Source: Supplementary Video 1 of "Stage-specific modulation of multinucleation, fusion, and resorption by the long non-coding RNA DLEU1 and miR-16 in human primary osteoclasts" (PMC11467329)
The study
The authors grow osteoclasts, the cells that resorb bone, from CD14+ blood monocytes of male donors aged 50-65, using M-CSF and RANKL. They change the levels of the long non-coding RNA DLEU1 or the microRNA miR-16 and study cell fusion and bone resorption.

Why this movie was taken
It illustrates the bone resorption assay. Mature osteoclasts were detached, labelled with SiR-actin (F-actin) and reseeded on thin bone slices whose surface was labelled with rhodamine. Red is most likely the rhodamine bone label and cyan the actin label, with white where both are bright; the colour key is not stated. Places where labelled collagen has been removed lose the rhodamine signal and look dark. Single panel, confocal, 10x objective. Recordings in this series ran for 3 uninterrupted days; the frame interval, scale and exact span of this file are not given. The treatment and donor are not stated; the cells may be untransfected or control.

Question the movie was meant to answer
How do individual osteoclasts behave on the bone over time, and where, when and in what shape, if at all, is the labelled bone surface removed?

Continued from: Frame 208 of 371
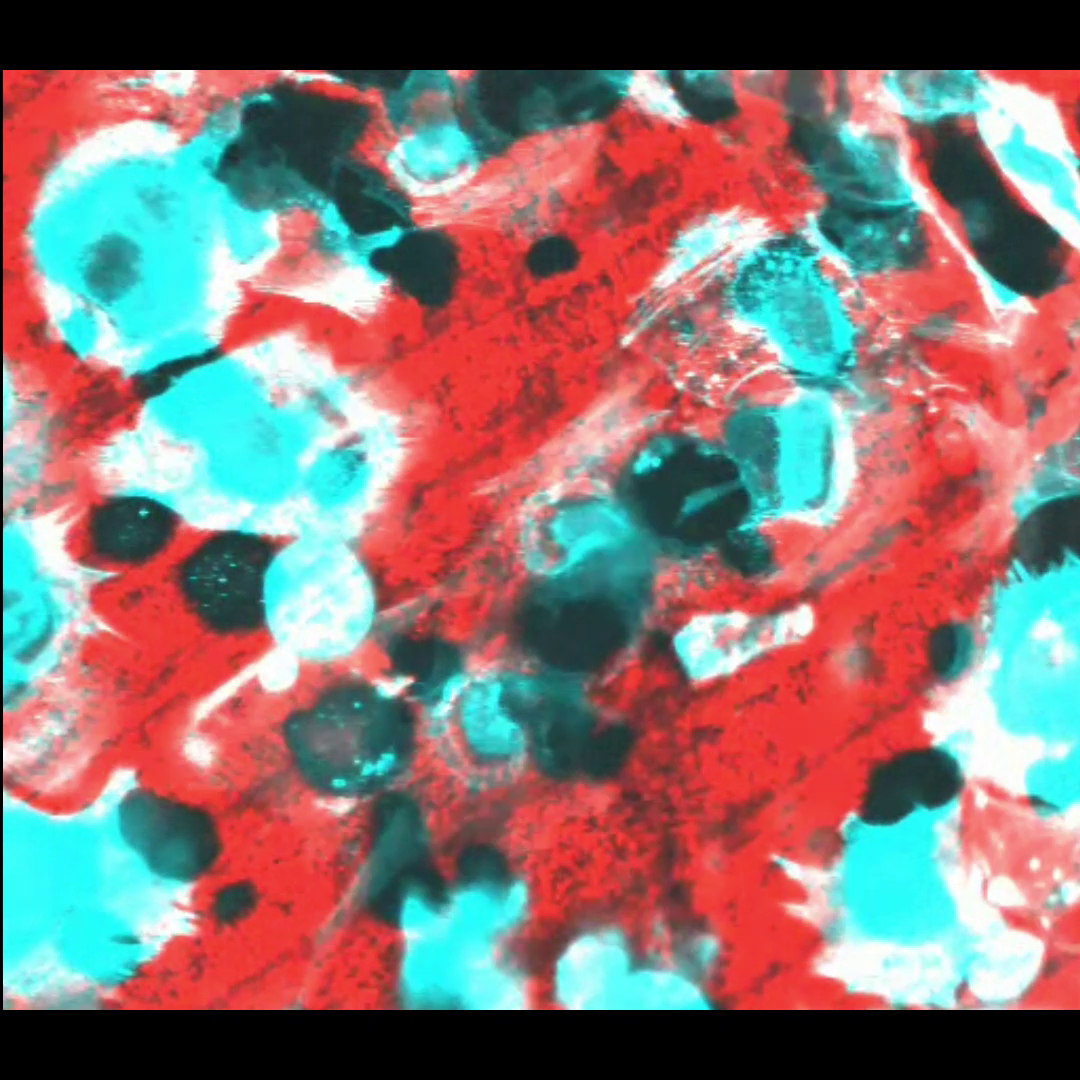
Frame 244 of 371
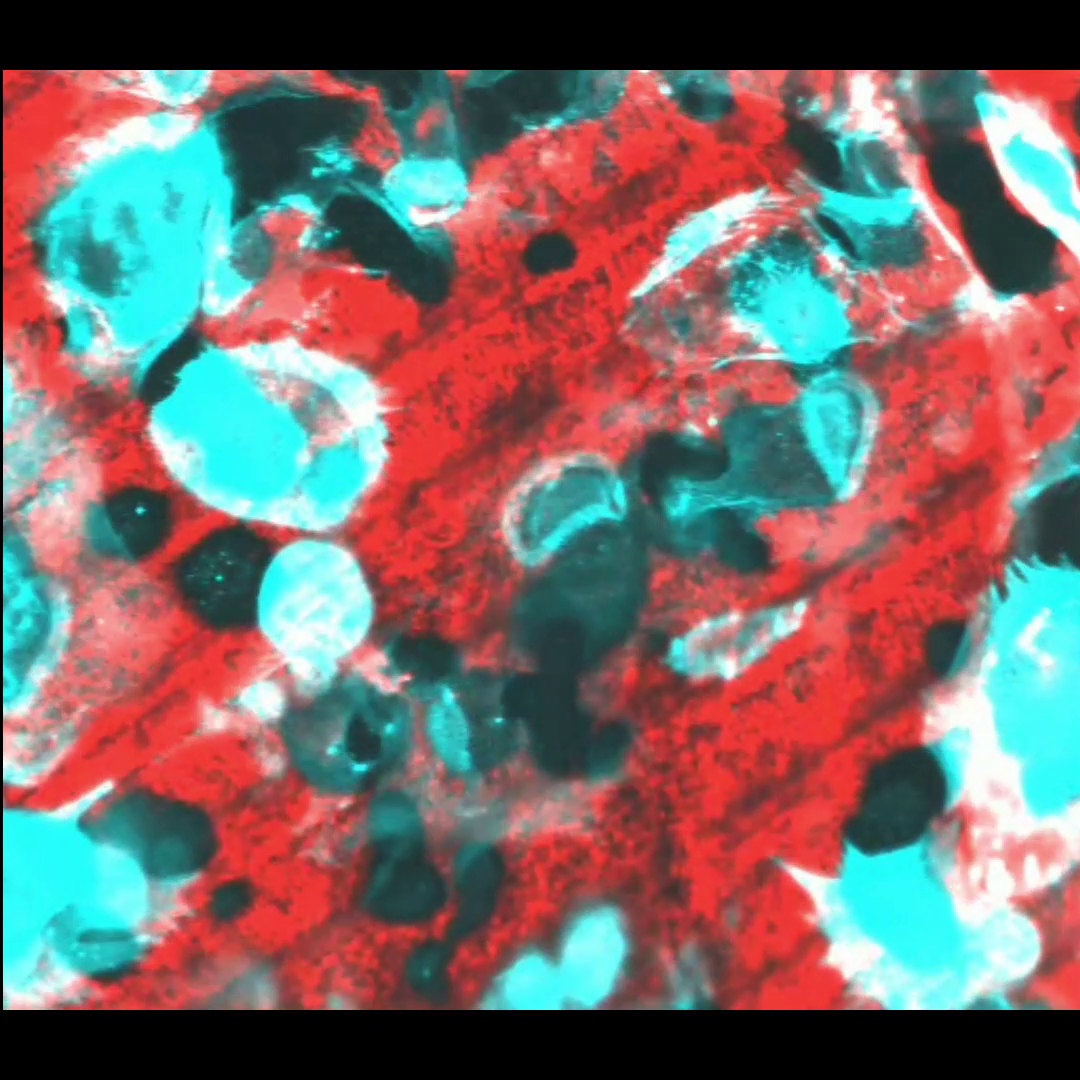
Osteoclasts now extend old cavities sideways, and the ring beside the central pit gives the clearest example. It grows into a half-moon, with actin over labelled bone on its outer side and a bright band facing the pit; rhodamine is largely missing inside and behind it. This fits fixed trench-forming osteoclasts, whose actin ring lies on fresh bone in front and on the cavity wall behind (PMC3827903), which would keep the acid and cathepsin K confined as the cell advances.

The ringed cell below behaves similarly at first: its front shifts away from the neighbouring pit, leaving label-free floor. It then narrows and loses much of its outer actin, so it may be pausing. Right of centre, the front tapers, yet the cleared edge moves on at its usual pace, by about a third of a pit width. The lower-right cavity also keeps lengthening under its cell.

In the young lower-left pit, the thin sheet over the floor opens and the bone beneath shows no label. The faint central label was therefore in the cell, possibly collagen it had taken up. Near the bottom, a bright cell that had recently slid over already visible cavities withdraws in the first half and exposes them again.

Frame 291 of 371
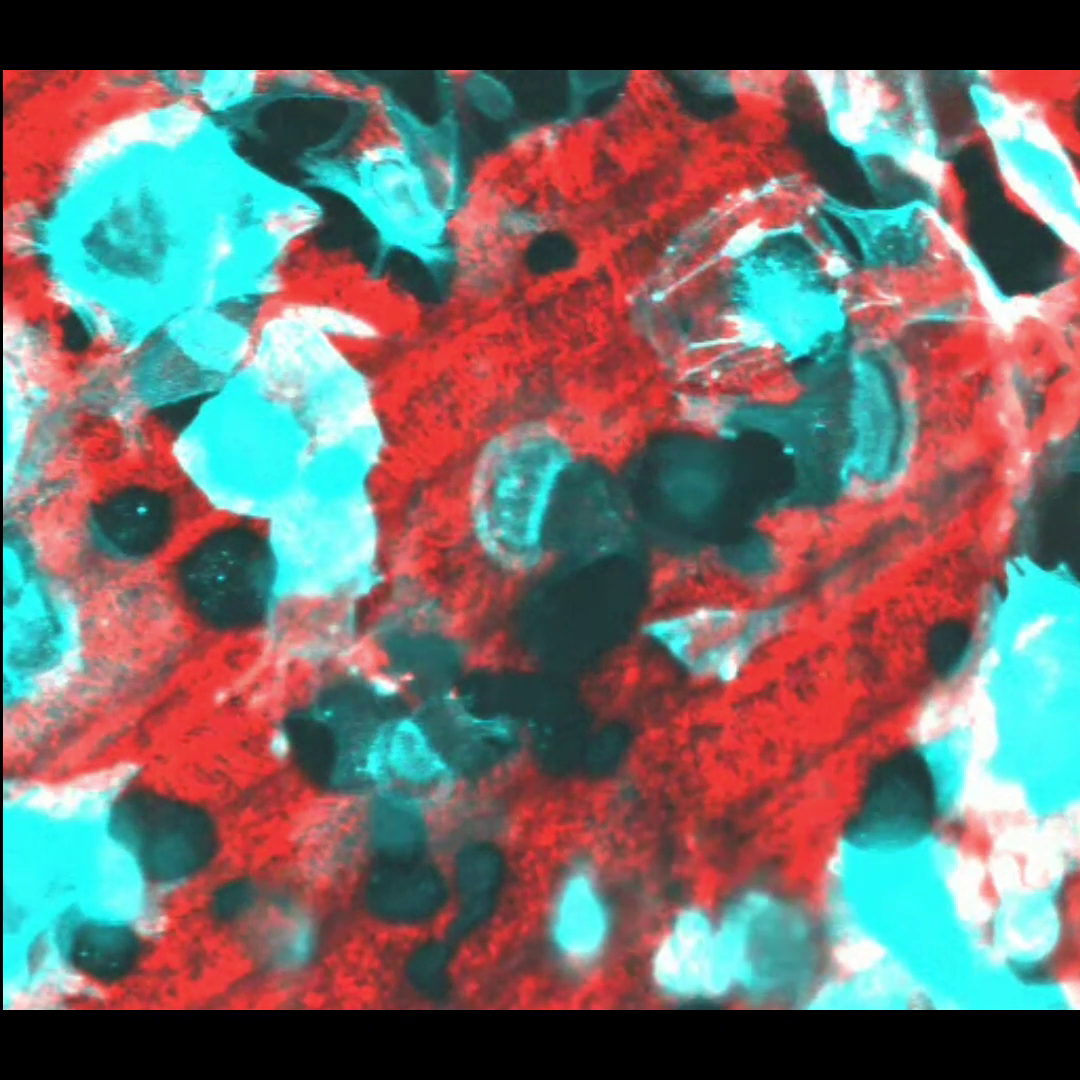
Osteoclasts keep cutting sideways, and the half-moon cell beside the central pit is now the best example. Its actin front advances steadily away from the pit onto labelled bone, its bright rear band follows, and the floor between band and pit stays label-free, so the cavity lengthens into a trench. Right of centre, the tapered front broadens again into a curved double band and moves outward by about half a pit width, while actin strands trailing into the old pit disappear, probably as the cell's rear retracts. Clearing there continued without a break, so the tapering reshaped the sealing zone without stopping it.

The cell below the central pit first shrinks to a narrow spindle, but it too removes collagen: it crosses the strip of labelled bone separating its cavity from the young lower-left pit, and by about frame 275 the two cavities join. It then rebuilds a wider actin loop with a rim over labelled bone on its lower side, probably re-sealing in a new direction. The lower-right cavity also reaches further under its cell.

The branched osteoclast meets the former teardrop cell, and late on the round cell reshapes into one continuous outline with it. This may be fusion, but tight contact or overlap could look the same.

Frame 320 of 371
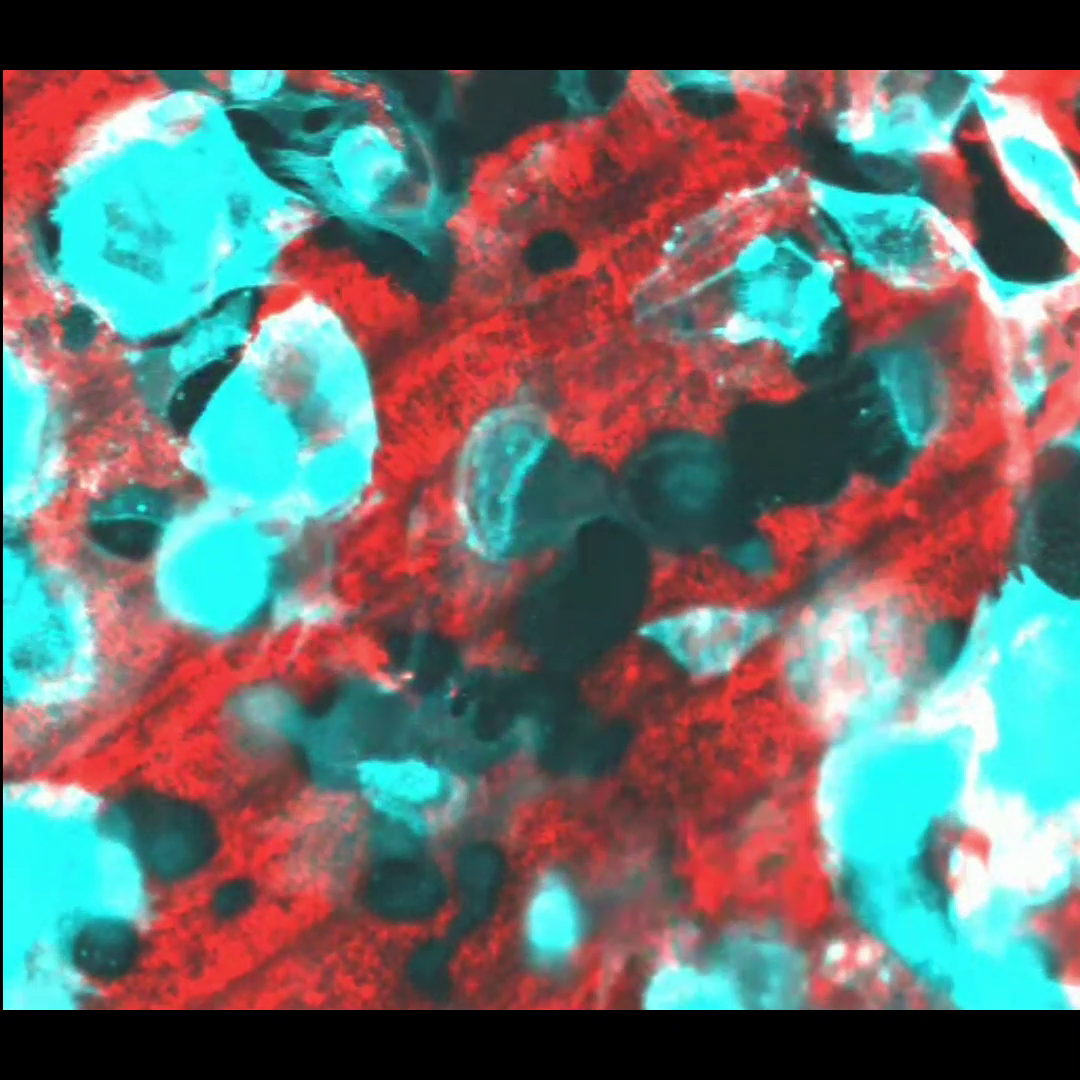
Osteoclasts are splitting apart, returning to old pits and carrying on with sideways resorption. The lower lobe of the branched osteoclast pulls away early and, by mid-interval, sits as a compact round body over the former teardrop cell's pit, so the fusion I suggested last time was more likely temporary contact. A rounded lobe likewise moves back over the exposed end of the lower-right cavity late on. Neither return has yet enlarged its pit visibly.

Right of centre, diffuse actin drains from the trench behind the front, leaving a longer, barer floor, probably as the cell's rear retracts. The front narrows and loses its double band, but the cleared edge still moves outward at an unchanged pace, so a thinner actin front is still digesting collagen. The half-moon cell also keeps its pace, its rear band drawn along behind.

Below the central pits, the actin loop closes into an oval and shifts downward, removing the label that separated its cavity from the pit below; the two join around frame 300. Its actin then condenses into a bright patch at the leading side. This is resorption in the new direction, one osteoclast linking several older cavities.

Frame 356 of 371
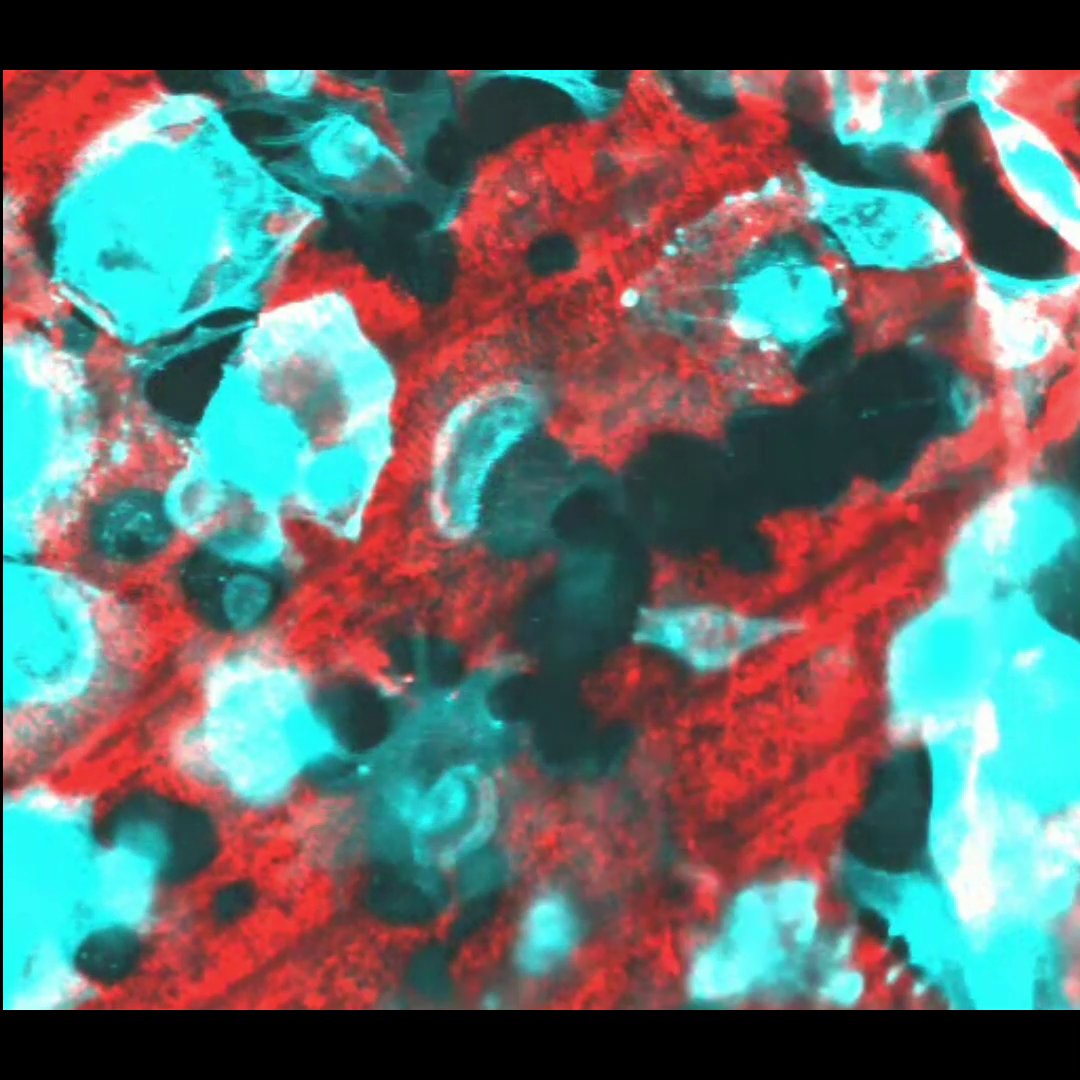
Osteoclasts are finishing one trench, extending others and abandoning pits they had only just revisited. Right of centre, the front briefly rebuilds a loop, tightens into a narrow actin band, then almost disappears near frame 350, leaving a long, label-free trench. Clearing slows only slightly before that, so resorption ends when the sealing zone comes apart. The half-moon cell still advances at its steady pace: its outer rim pushes over labelled bone, its rear band follows, and it thins to a crescent with more bare floor behind.

The lobe over the lower-right cavity leaves early as a two-lobed body, sits on labelled bone, then rejoins a large neighbouring outline, by contact or fusion. The bone beneath keeps its label, so it moved without detectable resorption. The round body over the former teardrop cell's pit also leaves quickly. A small actin loop remains inside that pit, but the pit does not grow, so neither return shows restarted digging.

Below the central pits, the condensed actin opens into nested arcs, and label thins beneath them while nearby bone keeps its own. The cell has rebuilt a sealing zone and is clearing bone in a third direction.

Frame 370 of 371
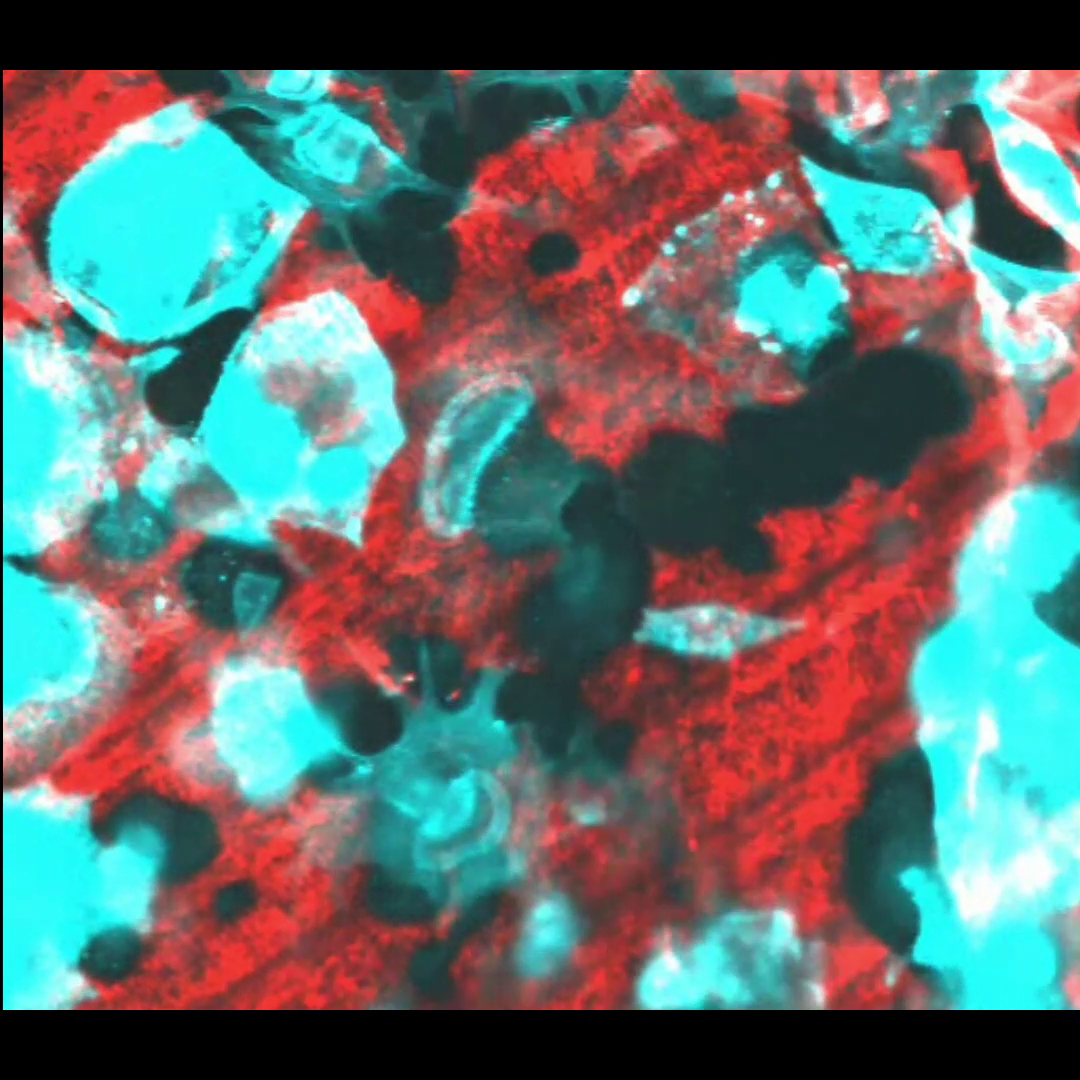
Osteoclasts are now mostly withdrawing from bone they have already cleared, while two keep resorbing. The large lower-right osteoclast spans its cavity with a cytoplasmic bridge that thins gradually, then lets go at its far end and recoils into a stub late in the interval, probably by actomyosin contraction. This exposes one elongated cavity: uncovered now, but dug earlier, as the cell extended its cleared patch sideways beneath itself. A strand across the pit beneath the large upper-left osteoclast also retreats late.

Right of centre, the last faint actin at the trench's end disappears and the trench all but stops lengthening, so resorption there has ended; whether that cell left or died is unclear. The half-moon cell edges further onto labelled bone, its rear band sharper and still bordering cleared floor, so sideways resorption probably continues. The nested arcs persist below the central pits, and the label beneath them keeps fading, so that cell is resorbing too.

Overall, round pits and elongated trenches coexist. Pits stop growing once their cell leaves, trenches lengthen under a moving actin front, and cell movement alone leaves the label intact.

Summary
Osteoclasts resorb bone by pressing an F-actin ring against it, then secreting acid and cathepsin K into the sealed space (known from other work). Here, removal was already under way in frame 1 and continued throughout, much of it visible beneath the cells because label shows under spread cytoplasm. Some cells dug in place: the round cell below the branched group widened its pit by about two-thirds, then slid off around frame 100, and the pit stopped growing. A dim ringed cell at lower left enlarged a spot first cleared around frame 37 into a wide pit by frame 120.

Others moved while resorbing. Right of centre, a pit became a trench from about frame 115, lengthening by about two pit widths at a nearly constant pace until its actin front vanished near frame 350. Beside the central pit a second trench began between about frames 125 and 145 and was still advancing at the end. The lower-right osteoclast enlarged its cavity about threefold from about frame 95, under its own body. An upper-right cell moved sideways from about frame 50 and stopped near 180. Abandoned pits kept their size, and cells crossed labelled bone without clearing it, so collagen loss probably needs a sealed, active cell.

The file holds about 207 distinct images. If they span three days they are about 21 minutes apart, an interval this method has used before (PMC5482982), and one file frame is about 12 minutes.

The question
The movie answers this well for several cells. Osteoclasts alternate between digging, moving and revisiting, and remove collagen only locally, at actin-rich contact sites. Pits widen under stationary cells (round cell, frames 1-97; lower left, mainly 75-120). Trenches lengthen behind moving actin fronts (right of centre, about 115-350; beside the central pit, from about 125-145 to the end; lower right, from about 95; upper right, 50-180). One cell below the central pit cleared label in turn to the side and below, joining older cavities (about 250-370).

Sites already cleared in frame 1 cannot be dated. Depth and mineral loss cannot be read, there is no length scale, and treatment is unknown, so the movie says nothing about DLEU1 or miR-16.

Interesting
First, the right-of-centre front tapered, broadened and lost its double band, yet its cleared edge advanced almost linearly. Steady trench speed is known (PMC5482982); what is notable is that actin shape was a poor guide to rate until it vanished. I am confident of the pace in this one cell. Measuring front shape against clearing speed in many cells, with an acid-sensitive probe, would test it.

Second, faint label returned over the lower-left pit, then disappeared when the overlying sheet opened onto bare floor. The cell may have carried collagen it took up. Confidence is moderate, because the signal was weak. Z-stacks and an endocytic marker would help.

Third, the branched osteoclast touched the upper-left cell, a cell from the left and the former teardrop cell, and parted from each, but never visibly parted from the ringed neighbour it joined before frame 48. Outlines alone could overcount fusion. I am confident about the separations, not about whether cytoplasm mixed. Mixing cells with two cytoplasmic dyes would test this.

